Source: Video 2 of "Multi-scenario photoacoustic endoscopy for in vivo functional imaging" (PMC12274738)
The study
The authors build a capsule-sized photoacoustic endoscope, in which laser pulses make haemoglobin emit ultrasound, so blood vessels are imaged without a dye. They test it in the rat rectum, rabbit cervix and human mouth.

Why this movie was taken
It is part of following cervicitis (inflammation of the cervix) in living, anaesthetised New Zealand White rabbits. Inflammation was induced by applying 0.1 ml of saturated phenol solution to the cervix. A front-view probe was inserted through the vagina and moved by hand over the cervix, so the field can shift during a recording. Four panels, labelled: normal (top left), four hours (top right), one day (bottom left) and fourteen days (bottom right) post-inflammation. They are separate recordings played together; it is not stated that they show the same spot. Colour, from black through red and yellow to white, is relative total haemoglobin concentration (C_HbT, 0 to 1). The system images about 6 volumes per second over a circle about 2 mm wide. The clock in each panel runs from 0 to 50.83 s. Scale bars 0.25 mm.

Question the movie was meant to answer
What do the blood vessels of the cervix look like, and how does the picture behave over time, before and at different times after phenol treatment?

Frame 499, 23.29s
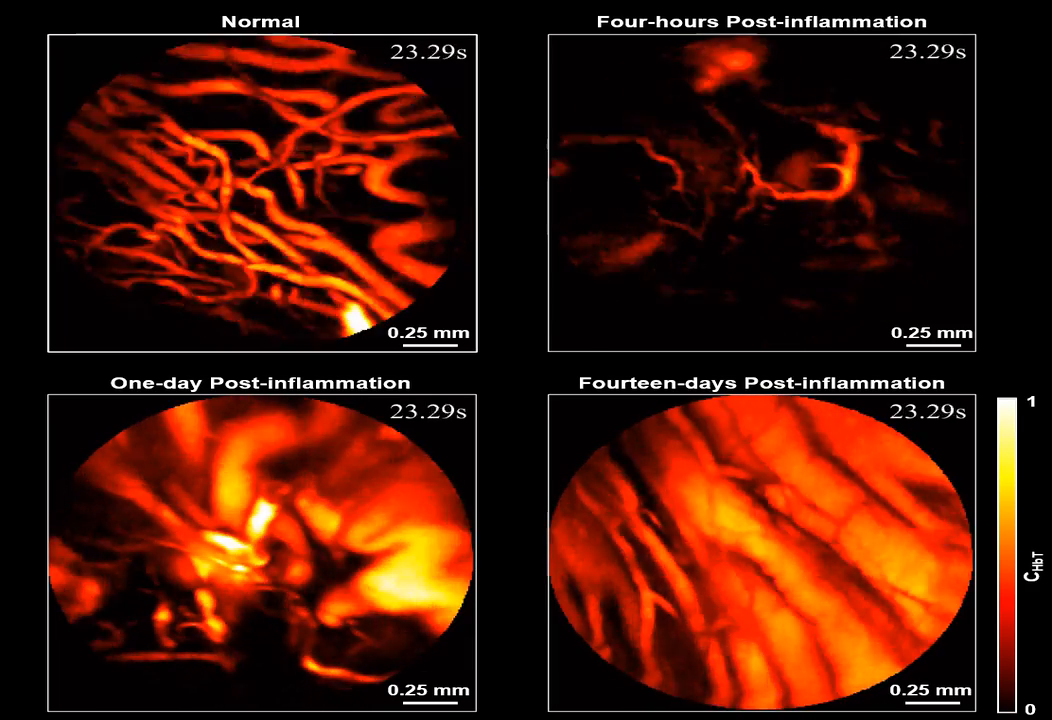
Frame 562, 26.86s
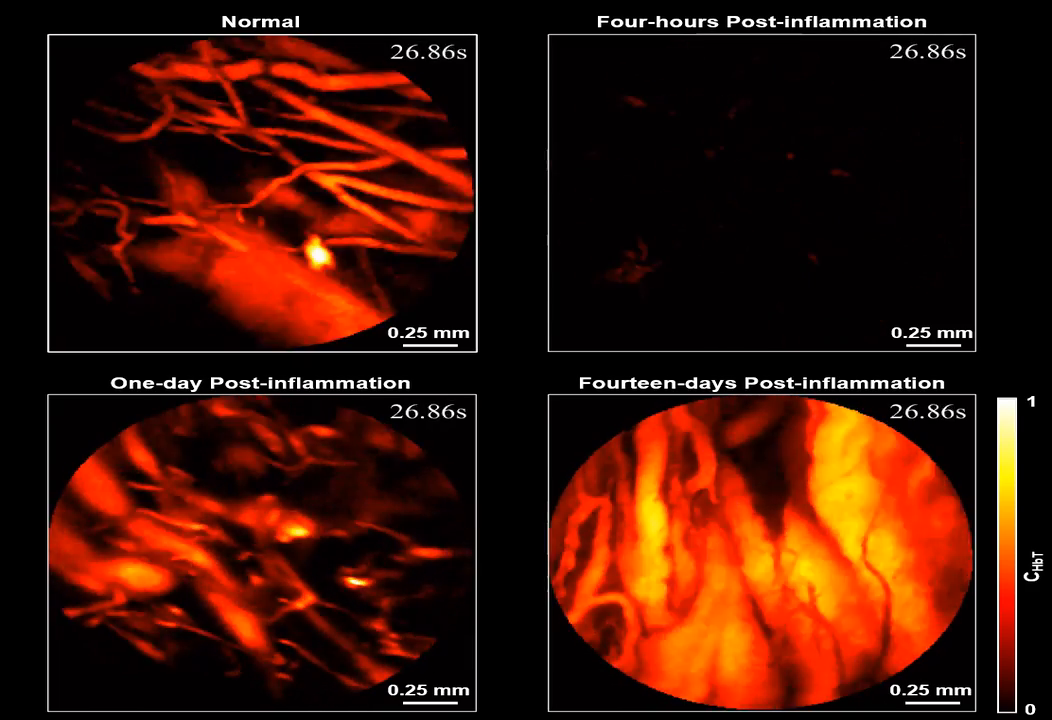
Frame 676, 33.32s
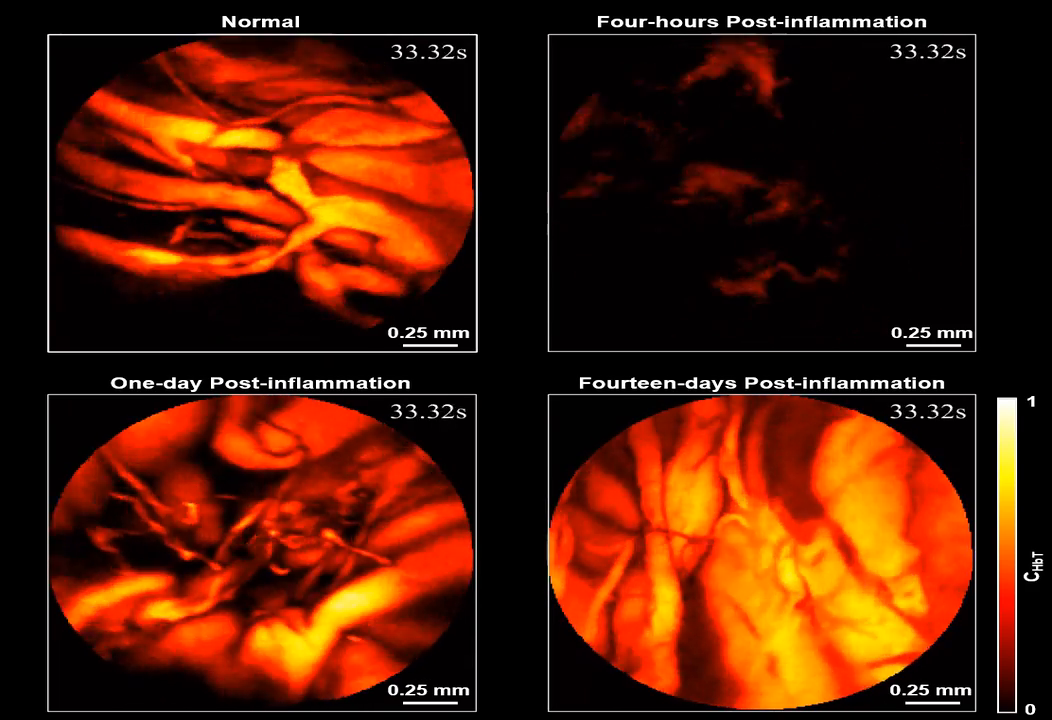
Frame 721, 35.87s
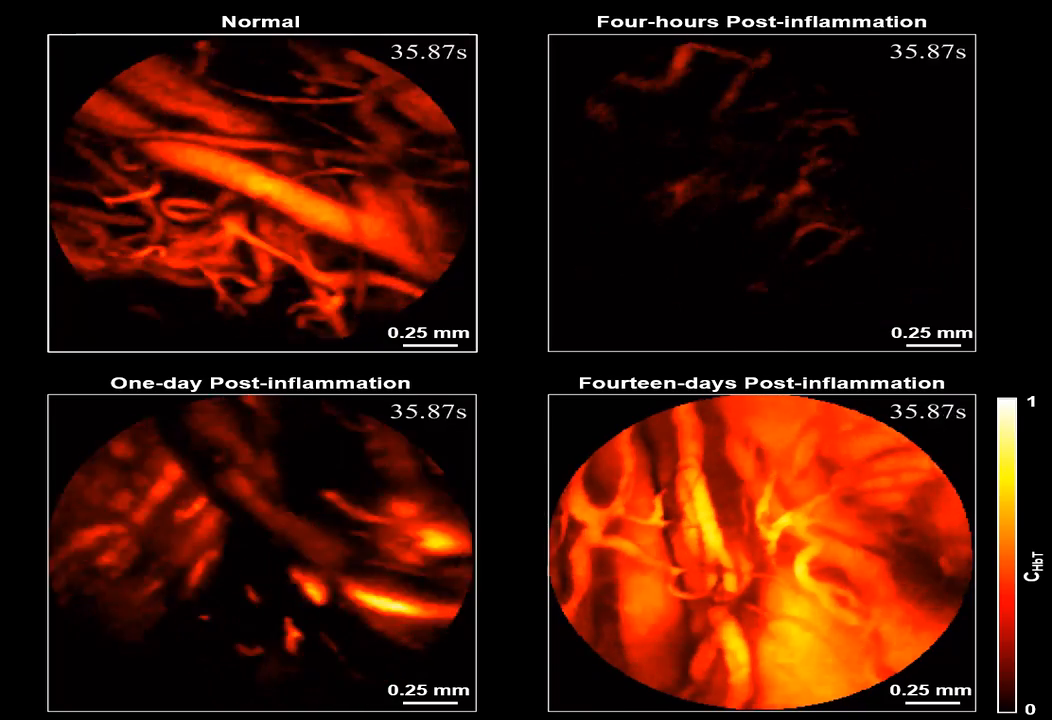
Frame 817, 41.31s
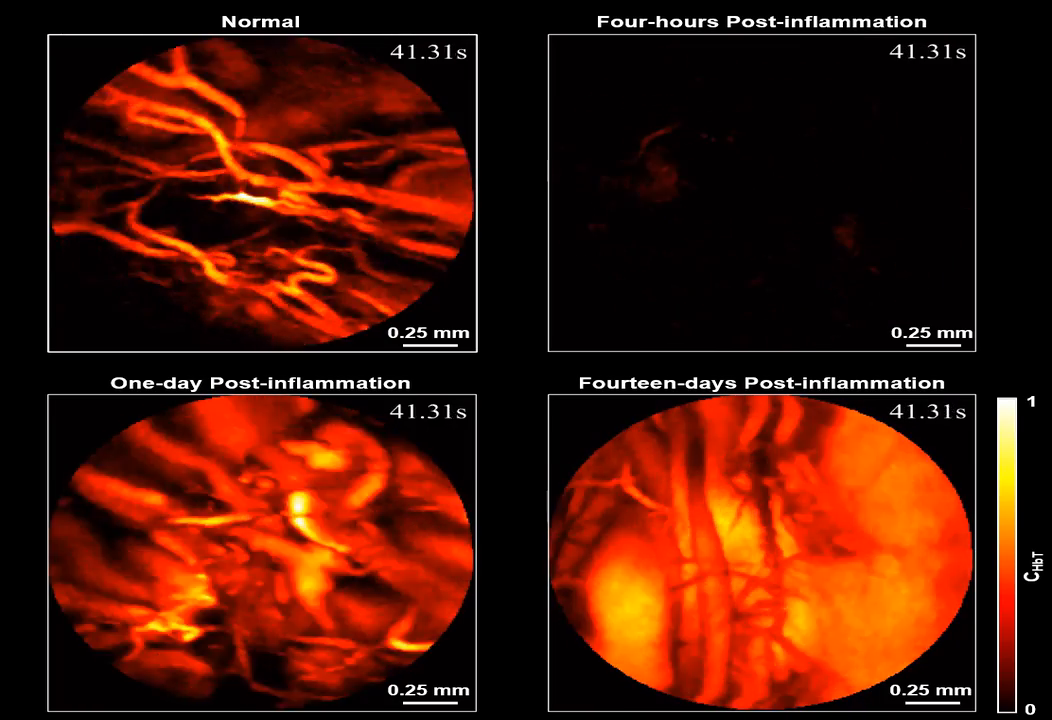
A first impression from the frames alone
A vein at maximum C_HbT borders an almost empty territory, and the empty side is the same on the second visit. Seen: at 30.43 and 31.96 s the confluence is at maximum C_HbT, while the tissue on its far side holds only faint streaks. When the same confluence returns at 36.38 and 37.74 s at a different place in the field, the empty tissue is again on that side. Known: caustic injury can leave a bloodless coagulated zone edged by hyperaemic vessels. Inference: this may be the edge of a phenol lesion, with an engorged rim vein. Probe tilt lifting the same edge twice, or a mucosal fold, is the main alternative. The notes describe the junction but not its one-sided dark territory.

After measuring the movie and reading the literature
Dark patch beside bright vessel: untreated tissue too
One day after a caustic chemical was applied to a rabbit's cervix, a very bright forked vessel borders an almost empty patch that stays dark on two passes of the probe, but untreated cervix shows similar dark patches that also move with the tissue, so the patch is not evidence of a chemical lesion.

The tests that would prove a lesion edge cannot be run from this movie: there is no surface echo, no depth signal, no image of the spot before phenol and no histology. The one test that can be run, whether untreated tissue shows the same thing, came out against the lesion reading.

What is seen is real. In the one-day recording a forked vessel reaches the top of the haemoglobin scale beside tissue that looks almost empty. I matched the fork in 20 distinct volumes over two visits, at different positions and angles. A box fixed to the tissue below the fork stays at 0.000-0.015 of full scale in 20 of 20 volumes, while the arc of the vessel reads 0.66-0.87. The box is dark even 0.12 mm from the field centre, so the border belongs to the tissue and not to the image rim. Sector values on the dark side agree between visits, 0.028 and 0.029, 0.051 and 0.041. This is one site in one recording.

Two features limit what dark means. Thin streaks, probably vessels, cross the void, so contact was not wholly lost. And a patch on the other side of the fork goes from 0.003 to 0.154 in 0.34 s at the same tissue coordinates; it also fills on the second visit. Blood vessels cannot grow back that fast. Focus, tilt, folding or sliding layers must switch signal on and off here; which one is untested. The authors describe a vessel vanishing within 0.34 s as layers move.

The control settles the weight. In untreated cervix, a branching vessel at 11.4-12.1 s borders an empty area that moves with the tissue. When untreated fields shifted, the dark box stayed dark in 18 of 23 matched pairs; at the one-day fork it did so in 111 of 114. The pairs overlap, so the difference is not a statistic. A tissue-fixed void beside a vessel is therefore not special to injury.

My reading, inferred, is sparse tissue beside a large superficial vessel, made emptier by depth, relief and the display floor (about 75%). A phenol lesion edge stays possible (about 14%): the fork's void never fills, and large voids are commoner on day one (32 against 16 of 301 volumes), mostly at this site.

The paper already circles a one-day low-density area and plots fewer branch points with wider vessels. It does not mention this border; supplementary pictures S9-S13 could not be opened. Bloodless zones with hyperaemic borders are long known in burns. Little is left as new.

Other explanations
(a) Phenol-lesion edge, coagulated territory with dilated rim vessel: about 14%. For: never fills; day 1; the paper reports rarefaction with dilatation; phenol-mucilage rats show necrosis and erosion at day 7. Against: untreated voids are tissue-fixed too (18 of 23 pairs); thin streaks persist inside; neighbouring darkness depends on pose. Untested: histology, thrombi, before-image of this spot, lesion position.
(b) Lost contact or bubble on the dark side: about 5%. Against: sharp streaks in the void, dark at field centre. The surface-echo test cannot be run.
(c) Absorption or shadow by oedema, slough or mucus: about 6%. For: oedema is marked at 4 h in Fig. 4c. Against: nothing specific.
(d) Edge vignetting, repeated or spliced frames: excluded for the two visits, as the junction sits at different field positions and angles.
(e) 'Vein' and 'engorged': untested; no oxygen map and no earlier image of this vessel in the movie.

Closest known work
Nearest: PMC12274738 (source; opened): same experiment, low vessel density with wider vessels at day 1, one such area circled. What is left as new: only that this particular border keeps its place on two visits, and untreated tissue does that too.
PMC8203674 (opened): pig thermal burn, vessel occlusion to 24 h, zones of coagulation, stasis and hyperaemia; skin, heat, histology.
PMC8947509 (opened): OCT angiography of eye burns, ischaemia as absent vasculature, with artefact warnings; other tissue and method.
PMC5893906 (opened): phenol-mucilage rat cervix, necrosis and erosion at day 7; no vessel imaging.
PMC8650802 (opened): phenol-glue rat cervicitis, hyperaemia and oedema graded; no avascular border.
PMC6279961 (abstract only): photoacoustic endoscopy of human cervix vessels; injury not mentioned.

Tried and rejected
Went against the lesion reading: untreated voids also tissue-fixed, 18 of 23. Pairs share reference volumes (7 untreated, 25 Y site), come from few sites and are not independent, so 78% versus 97% is not a tested difference.
Went against my own reading: the Y void never filled in 20 volumes; one-day large voids are twice as frequent (32 versus 16 of 301), though mostly this one site.
Corrected: my first report said untreated voids never lie beside a clipped vessel. Wrong: frames 541 and 613 show a white spot in fields with one-sided voids. What holds is that no untreated volume has more than 0.5% clipped pixels.
Weak: cross-visit streak matching peaked at 0.36 near zero shift in one window but at 0.29 on the window edge in a stricter one, controls 0.10-0.18; even within-visit matching peaked off zero (0.40). I do not claim that individual streaks repeat.
Redone: first dark-circle scan used a mis-centred field and an unreachable clip threshold.
Not used: one-sided-void counts (116 one-day, 39 untreated of 301) as a comparison of states; the criterion is loose.
Confounded: streaks fade late in visit 2 as the up-right side fills, but the box also moves outwards.

